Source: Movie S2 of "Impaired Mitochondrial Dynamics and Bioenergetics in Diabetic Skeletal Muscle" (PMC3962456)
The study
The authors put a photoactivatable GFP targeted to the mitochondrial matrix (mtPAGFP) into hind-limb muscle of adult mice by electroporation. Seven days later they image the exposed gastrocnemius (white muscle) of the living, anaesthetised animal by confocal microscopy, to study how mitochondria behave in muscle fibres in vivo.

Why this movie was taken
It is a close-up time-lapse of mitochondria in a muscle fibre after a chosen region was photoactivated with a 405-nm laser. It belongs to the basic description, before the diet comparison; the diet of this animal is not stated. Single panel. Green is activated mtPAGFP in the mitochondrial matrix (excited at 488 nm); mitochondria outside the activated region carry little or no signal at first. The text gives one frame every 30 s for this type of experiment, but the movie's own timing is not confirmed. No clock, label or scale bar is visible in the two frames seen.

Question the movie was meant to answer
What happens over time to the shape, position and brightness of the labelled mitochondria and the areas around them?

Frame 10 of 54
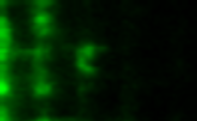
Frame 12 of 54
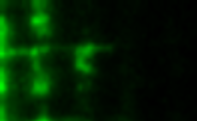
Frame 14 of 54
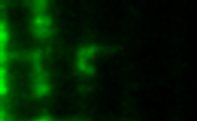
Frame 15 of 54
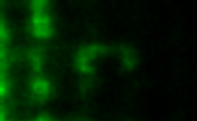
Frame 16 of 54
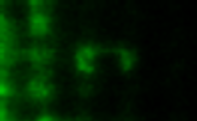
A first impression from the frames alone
Lengthwise tubule reaches a dark row, and a whole limb there becomes labelled within one frame and stays labelled. Seen: the donor's process appears at frame 10, creeps to frame 13, nearly reaches the next row at 14, and at 15 a full-length transverse limb in that row carries mtPAGFP and keeps it to the end. The new length at frame 15 (remaining gap plus limb) is roughly three times the largest earlier tip step, which suits filling of an existing organelle after a barrier opens better than continued creeping growth. Known: matrix protein does not cross intact inner membranes. Inference: this is a candidate for tubule-mediated fusion between sarcomere rows caught live in adult muscle. Caution: the donor's later process (46-48) also covers most of a sarcomere in two frames, so fast outgrowth turning along the row remains possible.

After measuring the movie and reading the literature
Muscle mitochondrion fills neighbour through a thin tube
In one event in living mouse muscle, a labelled mitochondrion grows a thin tube towards the next row, and between two frames a whole segment there lights up and stays lit; the paper itself already shows, plots and names this event as fusion through a nanotube.

This is one event in one recording, and the source paper already reports it. The tests that would prove fusion (a second marker in all mitochondria, fast z-stacks, partner bleaching, removal of fusion proteins) cannot be run on these files.

The fibre shows rows of mitochondria at each sarcomere. Just beyond the activated rows sits one labelled mitochondrion. From frame 10 it sends a thin process lengthwise; the tip nearly reaches the next, dark row at frame 14. At frame 15 the gap is bridged and a limb about 23 pixels long lies along the dark row. It was at background for 14 frames, reached about 90% of its following level in one frame, and stayed to the end. It is the largest one-frame rise in the dark area. Drift and saturation do not explain it; a small focus dip occurs at frame 15, but the limb remains when focus recovers. The observation is confirmed.

Filling of an existing mitochondrion fits best. Outgrowth would need about 32 pixels in one frame, against at most 9 before, then an end point that stays fixed for 40 frames. Yet other processes move up to 16 pixels in a frame, so outgrowth stays possible. The dark row has faint signal at the site beforehand, but no limb shape can be resolved. Elsewhere in the recording label fills patches that were faintly visible first, mostly over several frames. A second process stopped short of the next row, which stayed dark, so it tests nothing.

The donor's loss does not help. Most of it comes while the process grows; around filling the donor falls 3.6 units while bridge and limb gain about 21. The donor change at that step is no larger than at other times. A single plane cannot close this balance, since mitochondria extend in depth.

The paper names the movie 'nanotunneling mediated-mitochondrial fusion', describes filament, contact and transfer, boxes both mitochondria in Fig 2A and plots the jump in Fig 2B. Its plot shows mitochondrion 1 falling about a minute before mitochondrion 2 rises, which the text passes over. Similar transfer in heart cells was described in 2013, as reviewed in PMC7773778.

Movie S1 is the wider view of the same recording, not a repeat, and each file omits frames found in the other. Timing matched by eye to Fig 2 makes a long gap at frames 14-15 unlikely.

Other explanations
1. Fast outgrowth turning along the row (about 0.15). For: thin processes move fast (16 px retraction in one frame, f45-46; leftward process spans the gap in about two frames, f46-48); no limb outline seen beforehand. Against: needs about twice that speed, at once thicker and brighter than the process, stopping at a point then fixed for 40 frames.
2. Donor and limb already continuous, with a constricted or unseen link that opened (about 0.12). For: the paper reports pre-connected networks (Fig 3); donor loss does not match partner gain in plane. Against: the visible tip advances stepwise first and the limb has no label in f1-14.
3. An already labelled limb moved into focus (about 0.03). For: focus and far-left rows dip at f15; in-plane total rises. Against: no limb in 14 varying frames, present in all 40 that follow, joined to the tube.
Not a mechanism, but a caution: missing frames at f14-15 could make filling look sudden. S1 jumps from the match of S2 f14 to that of f26, and S1 f11 is absent from S2, so both files omit frames. Matching Fig 2A 10 min to f12 by eye puts f15 at about 690 s at 30 s per frame, where Fig 2B shows the rise, so a long gap is unlikely; this match is visual.

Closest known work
PMC3962456 (source, opened): nearest; same event, same movie, same interpretation. What is left over is only the donor timing.
PMC7773778 (review, opened at passages): describes the 2013 PNAS mtPAGFP study by Huang et al. in adult heart cells, with kissing and saltatory nanotunnelling transfer; same phenomenon, heart instead of skeletal muscle. The Huang paper (PMC3581932) was tried and is not in the open collection.
PMC6513570 (opened at passages): electron microscopy of nanotunnels, 2.1 per 100 mitochondria in healthy human muscle; static. It cites Eisner 2014 and 2017 and Vincent 2017 (not opened) for protein transport.
PMC10997448 (review, opened at passages): says nanotunnels can carry proteins; no live muscle event in those passages.

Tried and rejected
Mass balance as a test for fusion: total in-plane signal swings as much at other frames. A limb-shaped outline before f15 from averages of f1-9 and f1-13: only a row band and a bright patch near the contact point at about x 127, y 44. Correlated flicker of donor and limb (r = 0.52) as evidence of a shared matrix: shared focus changes confound it. The second process as a failed-contact control: it stopped short of the row. Movie S1 as an independent repeat: same recording. Title searches for the original heart and skeletal-muscle fusion papers did not return them.

